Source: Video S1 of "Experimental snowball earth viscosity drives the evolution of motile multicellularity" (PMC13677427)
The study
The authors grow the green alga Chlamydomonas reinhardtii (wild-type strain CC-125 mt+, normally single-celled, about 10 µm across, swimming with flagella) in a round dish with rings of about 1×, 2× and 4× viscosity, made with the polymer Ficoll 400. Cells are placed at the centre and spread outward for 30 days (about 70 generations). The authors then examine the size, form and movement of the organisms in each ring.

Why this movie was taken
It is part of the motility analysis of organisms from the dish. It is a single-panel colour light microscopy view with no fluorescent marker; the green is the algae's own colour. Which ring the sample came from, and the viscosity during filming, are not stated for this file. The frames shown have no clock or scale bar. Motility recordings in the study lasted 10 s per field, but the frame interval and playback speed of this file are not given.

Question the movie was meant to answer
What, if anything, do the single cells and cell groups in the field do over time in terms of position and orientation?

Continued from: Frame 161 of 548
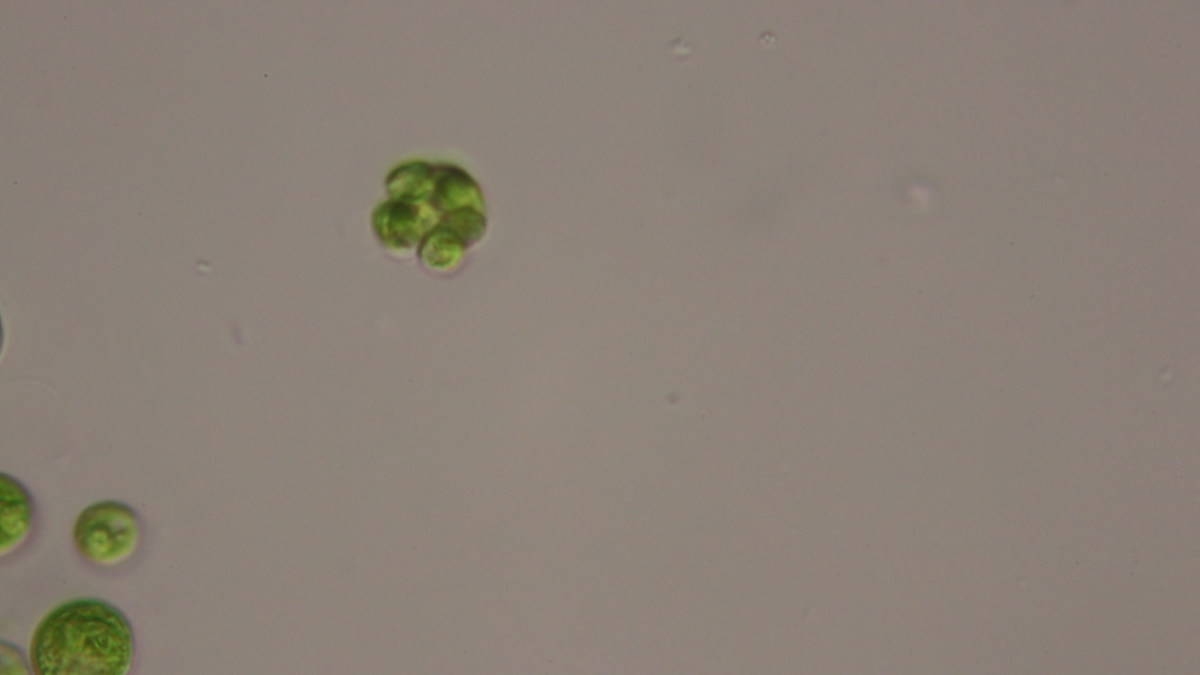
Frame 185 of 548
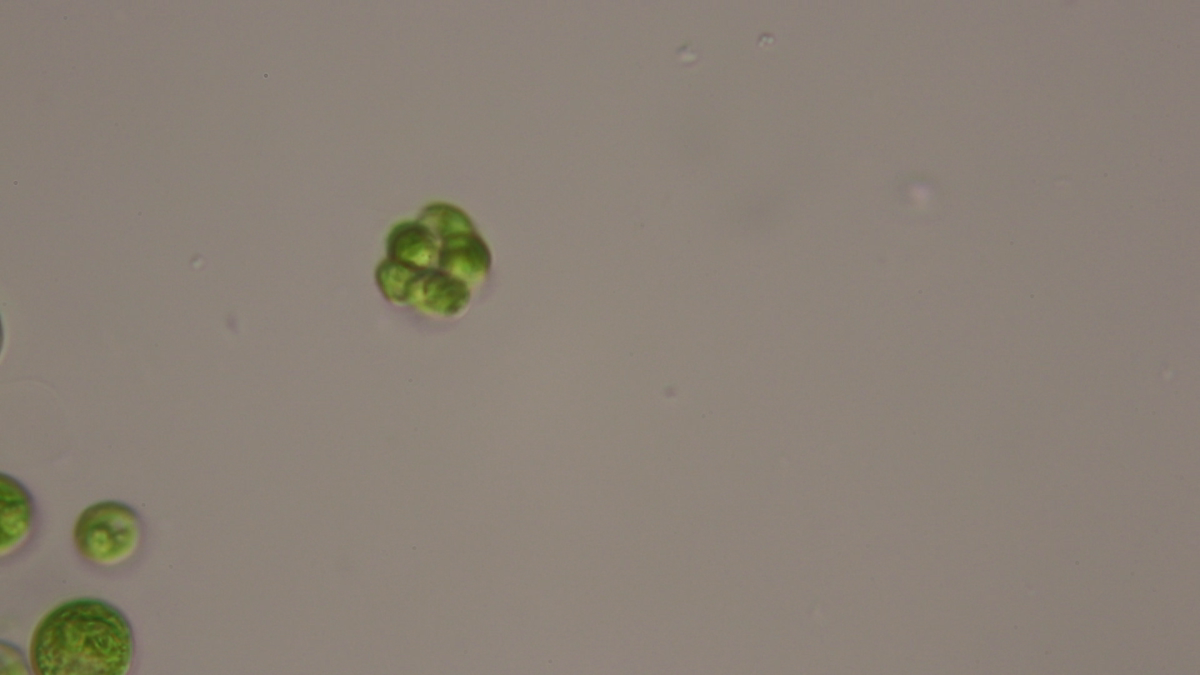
The cell group is still propelling itself, but progress has become inefficient: it covers a little less than half its width on the downward heading, in a longer stretch than the last half-width took. It steps forward early, slips slightly back up while rolling, then creeps steadily down and shifts sideways at the end. The closest specks drift a little the opposite way, so flow is not carrying it.

During the stall the roll brings four rounded cells into a square with a fifth above. The upper cells then merge in outline, and the lobes finally tilt roughly 20 degrees clockwise, reversing the earlier turning sense. Fine lines, probably flagella, appear first at the lower edge and later on the upper, trailing flank. Flagella on opposite sides would probably oppose one another more at these angles and change the net torque; a weaker beat is also possible.

The pale centre gives way to a dark cleft during the roll, so I would withdraw the last note's slight preference for a real gap or matrix. The cells remain joined.

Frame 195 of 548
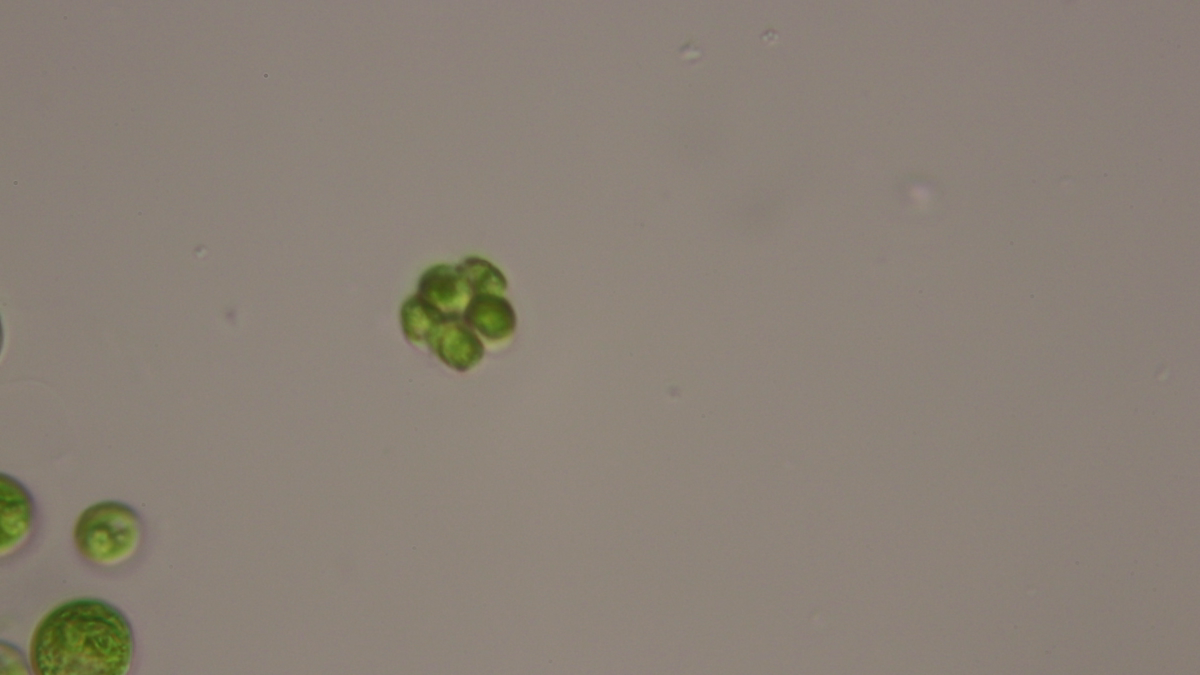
The cell group has regained effective propulsion: it covers about half its width, down and slightly sideways, in well under half the time the last, shorter advance took. It barely moves at first, then accelerates and holds a fairly steady pace. One speck ahead of it moves about a tenth of its width the same way, but others drift slightly upward or hardly at all, so flow is not carrying the group; it may be pushing fluid ahead of itself.

The clockwise turn seen at the end of the last note continues by some 15 to 20 degrees, mostly once the group is moving fast. It also rolls, partly tucking the top cell behind its neighbours. Fine lines, probably flagella, trail from the upper flank as it picks up speed, so at least some lie behind it. Thrust probably became better aligned while staying off-centre, though stronger beating would do the same.

The pale centre brightens briefly, then darkens as the group rolls, supporting a viewing-angle effect. The lowest cell now tapers to a blunt point on the leading side, perhaps its flagella-bearing end, but tilt could produce that outline. All five visible cells keep their neighbours.

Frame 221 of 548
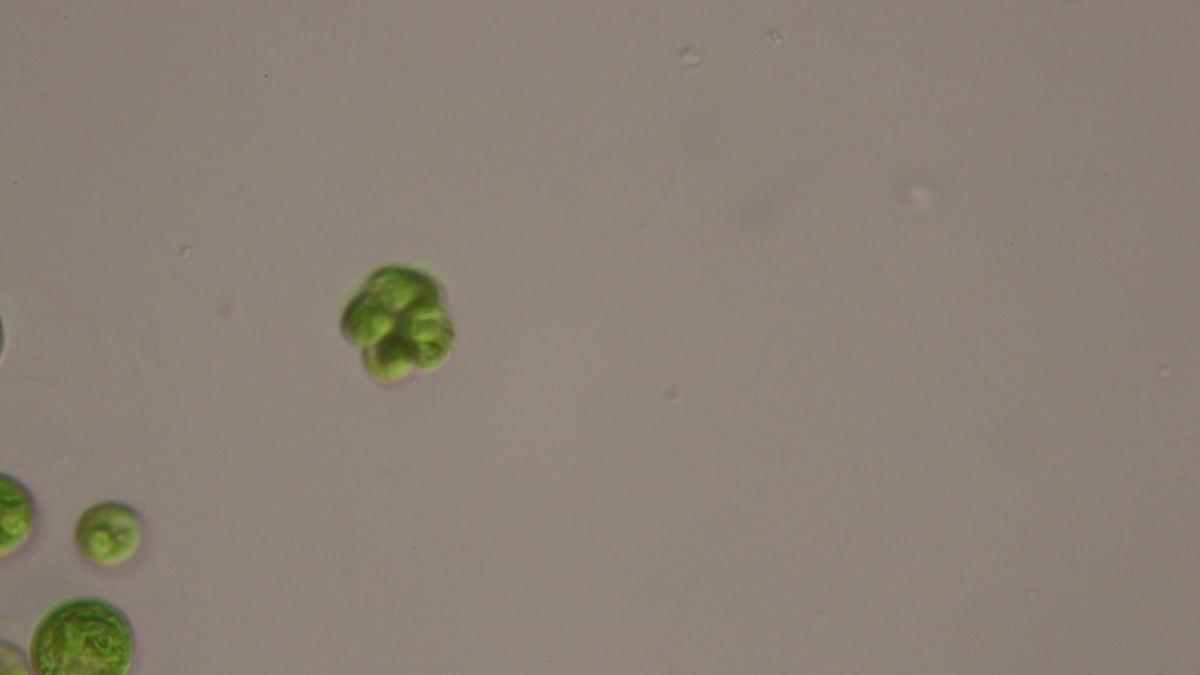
The cell group turns from its downward course to a sideways one, ending about half its width away and nearer the still single cells. It first sinks while rolling and turning clockwise by roughly 50 degrees, carrying the lowest cell round to the flank, then nearly stalls with its cells holding almost the same arrangement. It then surges sideways and slightly upward while rolling again. Roll and travel rise and fall together here, as expected if the same flagella supply both thrust and torque. A fine line, probably a flagellum, stands out from the upper flank facing away from the single cells from before the stall until the surge, where it trails; it cannot show which cells do the driving. One speck below drifts down by about a sixth of the group's width, and others move less and in other directions, so flow cannot explain the sideways advance.

During the first roll a sixth cell appears as a crescent beneath the lower pair, strengthening the case for a second layer and making eight daughters more plausible, though still uncounted. The blunt point on the lowest cell rounds off as the group tilts, so it was probably a viewing-angle effect rather than a flagella-bearing end. All the visible cells stay joined.

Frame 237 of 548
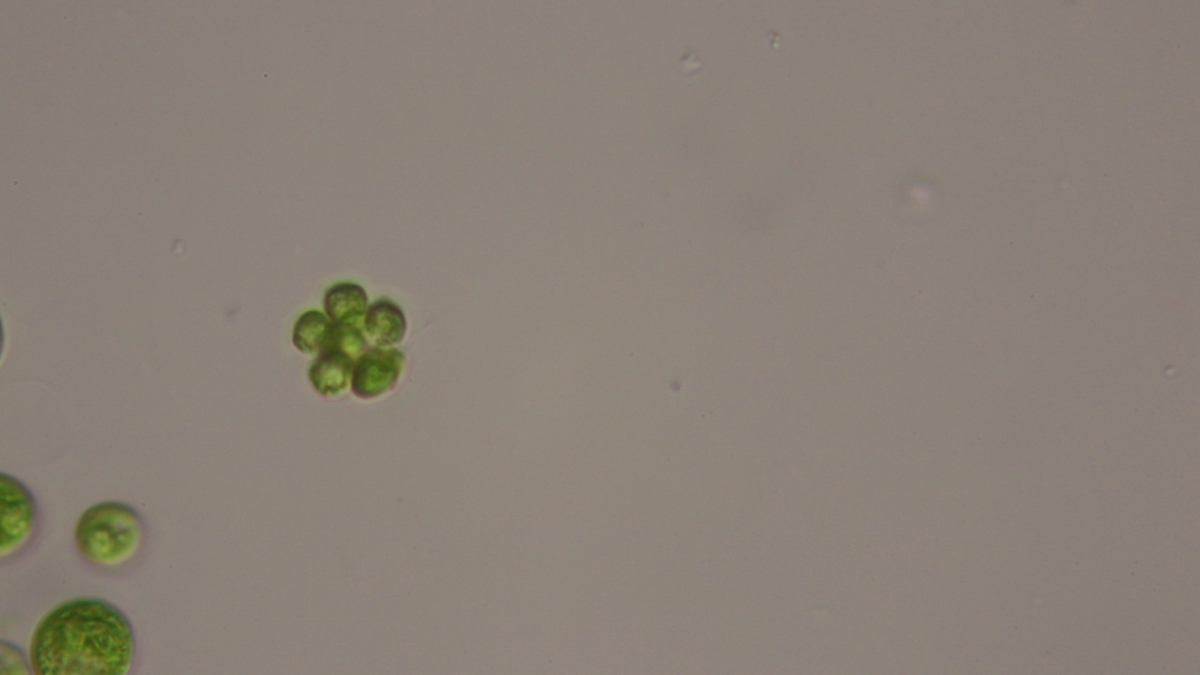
The cell group swims a little less than half its width sideways and slightly down, toward the still single cells, while rolling until it faces us as a rosette. It alternates quicker steps with slower progress. The second quick step accompanies the roll that opens out a five-cell ring. One speck below it moves down and the opposite way sideways by more than a quarter of its width, while other specks shift less than a tenth. A shared current would not do this, so the group remains self-propelled and its flagella may be driving fluid away beneath it.

A sixth rounded cell then comes into view within the ring, where the centre had looked pale. That centre is therefore occupied from this angle, further weakening the idea of a gap. Each outer cell bulges separately between deep clefts, making one tight mother wall around them all less likely. They are probably held near their inner faces, by matrix or incomplete separation. The group's overall width hardly changes, so they are not visibly dispersing.

A fine line projects from the trailing flank. If it is a flagellum, simple pulling from the front cannot be the whole story.

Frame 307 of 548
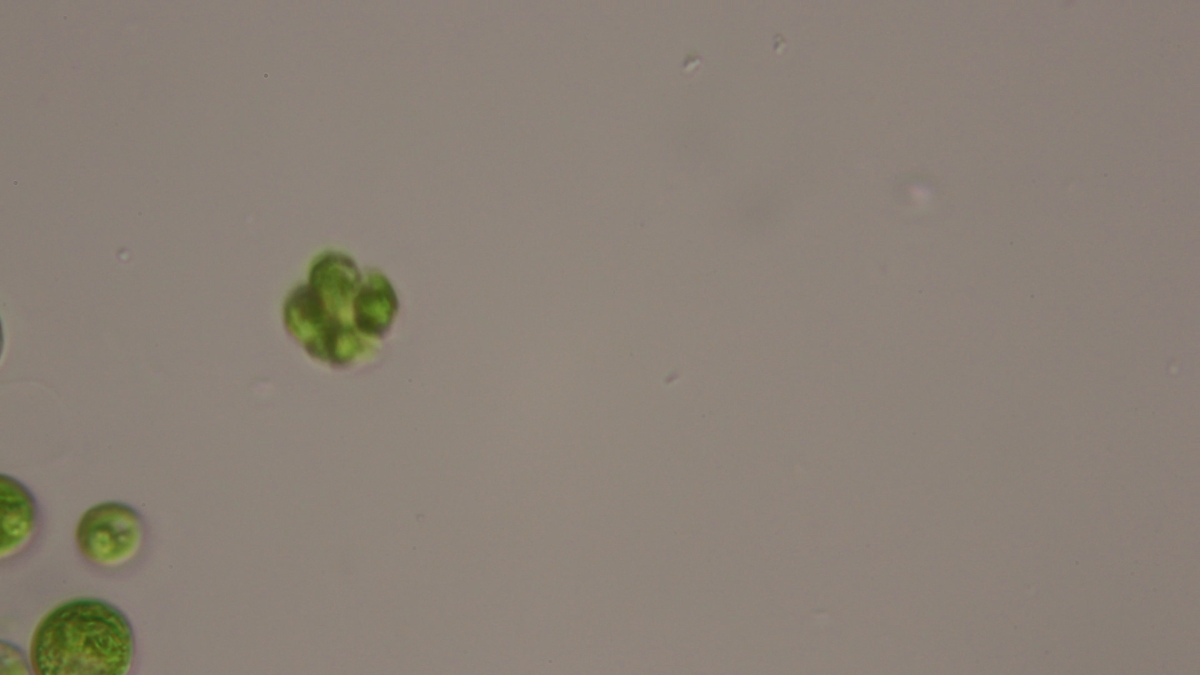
The cell group loses most of its forward progress, ending only about a third of its width away in a much longer interval than the last. For most of that time it hovers with small shifts and faces us as a rosette, with five outer cells in stable order while the central cells shift in view. It then edges sideways, rolls sharply and kicks back and upward.

Early in the hover two fine lines spread from nearly one place on the outer flank, and the angle between them changes from frame to frame. They are probably the two flagella of one cell, still beating while the group goes nowhere, so hovering more likely means several flagella pushing against one another than all of them stopping; weaker beating elsewhere remains possible. A nearby speck approaches the group, then moves down past it, while another on that side steadily drifts away by about half the group's width. Distant specks barely move, so beating flagella may be stirring local fluid even without travel, although the specks could be motile bacteria.

As it rolls, the rosette becomes compact, then four-lobed with a deep side cleft. This is overlap in a three-dimensional cluster; no cell separates.

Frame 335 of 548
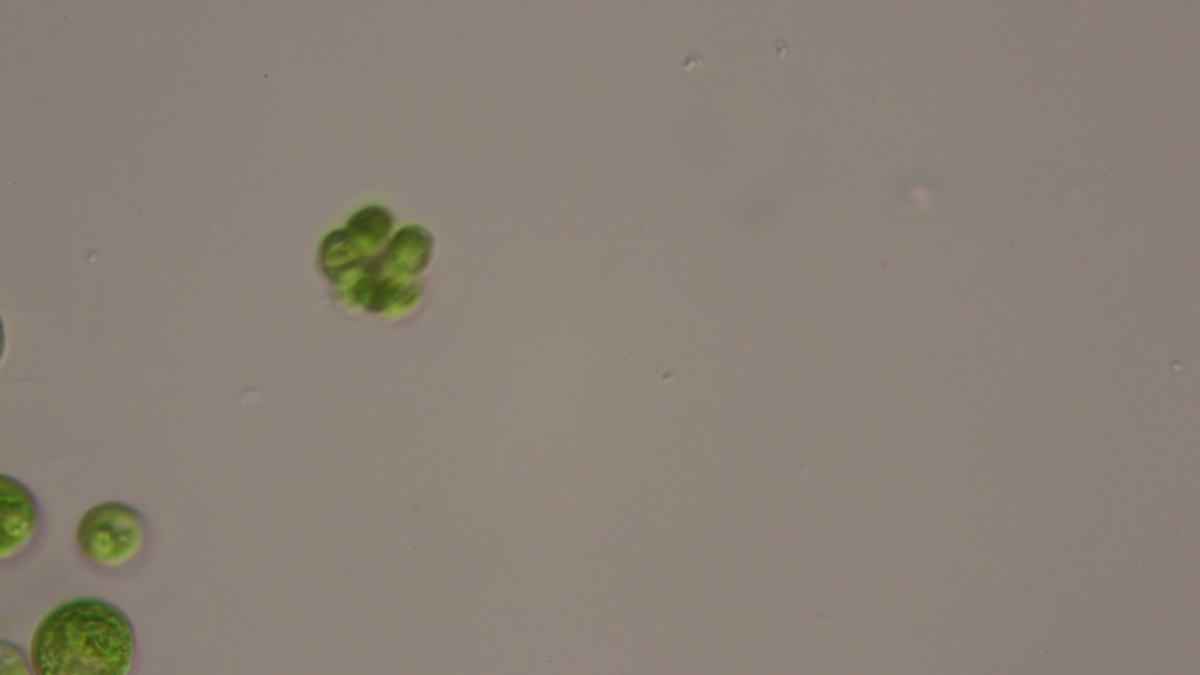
The cell group resumes effective swimming and reverses course, moving about half its width upward and away from the still single cells in well under half the time of the preceding hover. It climbs first, slows and shifts sideways, nearly stalls, then makes its largest advance at the end. One neighbouring speck keeps drifting the opposite way by about a quarter of the group's width, while the others move little, so the group is again propelling itself.

The early climb comes with a clockwise turn of roughly 45 degrees. A roll then resolves the broad mass on one side into separate cells and opens a rosette of about six before the final surge. Flagella on different cells probably push against one another less at this angle, giving more net thrust, though stronger beating would also fit. A faint line near the trailing lower flank may be a flagellum.

The cells stay joined through the reversal, so a change in heading does not require any cell to detach or rearrange.

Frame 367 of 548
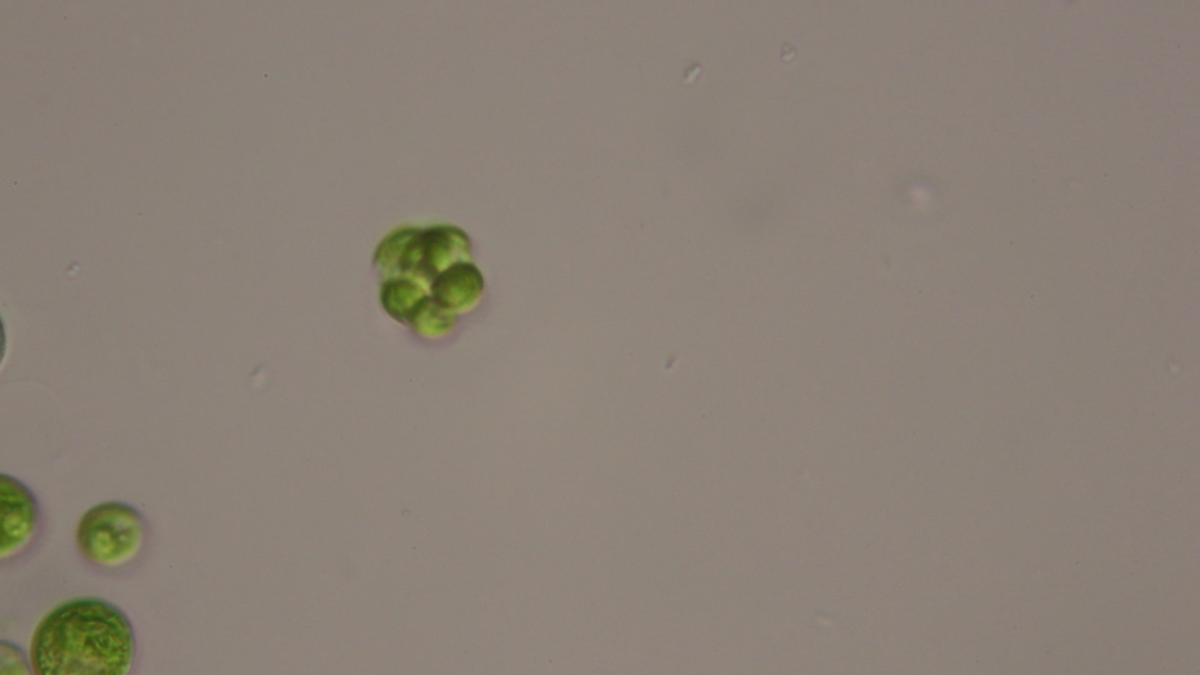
The cell group keeps swimming but bends its course, first sideways and upward, then over and downward, ending about half its width from where it began. It starts fast, slows at the top of the arc, nearly stalls after turning down, then picks up again. Nearby specks shift by up to a fifth of its width in different directions and the single cells stay still, so it remains self-propelled.

As it curves, the right-hand cell swings clockwise by roughly 30 degrees and a roll brings the lower cells into sharper focus. Off-centre flagellar thrust on a turning body would keep redirecting travel this way. A fine line hangs from the lower flank during the fast start, on the trailing side, and is probably a flagellum; it is lost later.

The upper cells now appear as dark crescents with paler interiors facing down. A *Chlamydomonas* chloroplast is cup-shaped and opens toward the flagellar end, so cups seen side-on are possible. But the still small single cell is shaded the same way, dark above and pale below, so uneven lighting probably causes much of this and the crescents cannot be used to tell which way each cell faces. At least six joined cells remain distinguishable.

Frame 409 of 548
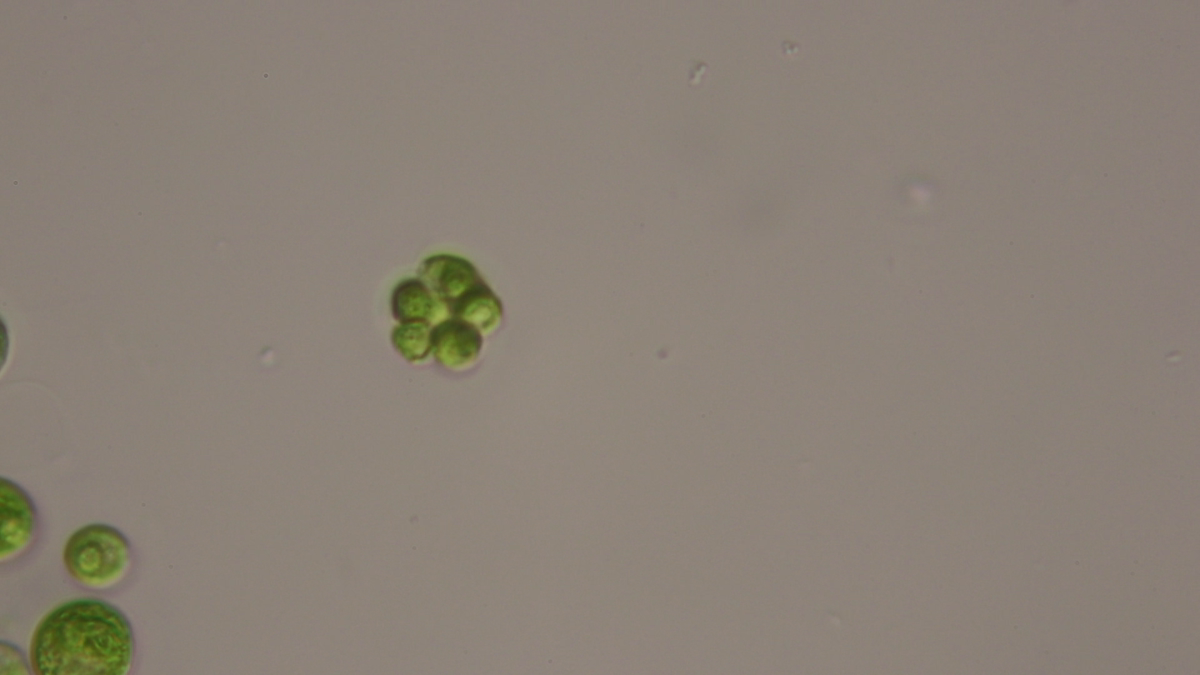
The cell group spins without getting far, then switches to travel. It first creeps downward, slips back a little and hovers while rolling to face us as a five-cell rosette. During the hover its cells turn together clockwise by some 30 to 40 degrees with almost no net travel. A final burst then carries it about a quarter of its width sideways and down, and during it the rosette tips out of the plane, closes up and reopens. Spin can therefore occur without travel, though here travel comes with a roll, as in the frame 221 note. Flagella around the ring probably spin it while their forward pushes cancel. A fine line on one flank, on the trailing side in the burst, is probably one of them.

The small single cell also moves abruptly during that burst, by about 40% of its own diameter within some six frames, slowing as it goes. It crosses about two thirds of the gap to the large cell, away from the group's sideways heading, and its round, pyrenoid-like body shifts within the outline, so it rolls too. The large cell stays put and nearby specks barely move, so flow is unlikely. This cell is not permanently stuck and may have flagella; an unseen nudge or release from the glass remains possible.

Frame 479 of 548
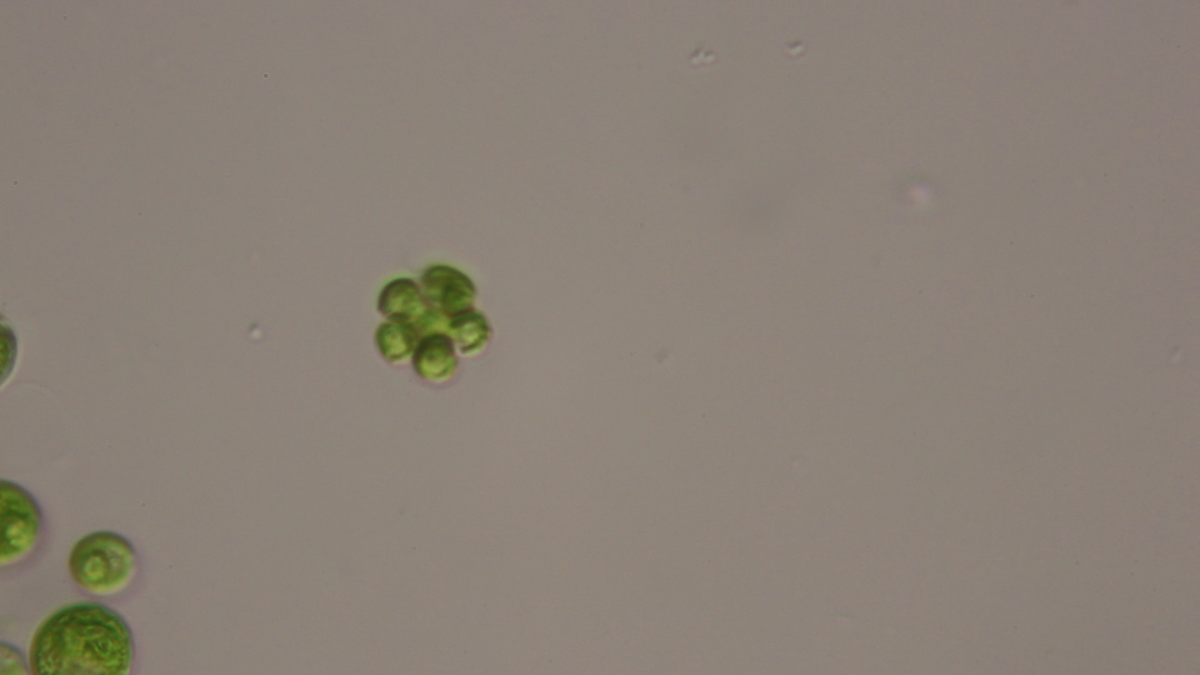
The cell group is turning over most of its propulsion in place, with little net progress. It first slips upward, then sideways away from the single cells, and from mid-interval swings back and down, ending only about a sixth of its width from its start. Its rosette rocks too: the large uppermost cell tilts clockwise, returns to the top and holds there, then tilts clockwise again by some 20 degrees, and this last quick tilt comes with the largest sideways move. The tilts are mostly in-plane, with brief tips out of it, and five outer cells keep facing us around a green centre, probably a sixth cell. Flagella around the ring are probably almost balanced, so small fluctuations reverse both drift and spin; weaker beating remains possible.

One nearby speck moves upward by about a quarter of the group's width as the group descends, perhaps in stirred fluid, though it could be a bacterium.

The small single cell does not jump again, but it creeps on by about 15% of its diameter, slowing, and farther than its neighbours, ending almost against the large cell. Soon after the jump a fine curved line stands out from its upper rim and shifts along it before being lost. It is probably a flagellum, so the jump was probably the cell's own movement. Another single cell at the edge of view moves slowly inward by about a tenth of the largest cell's diameter; drift or a push could do that.

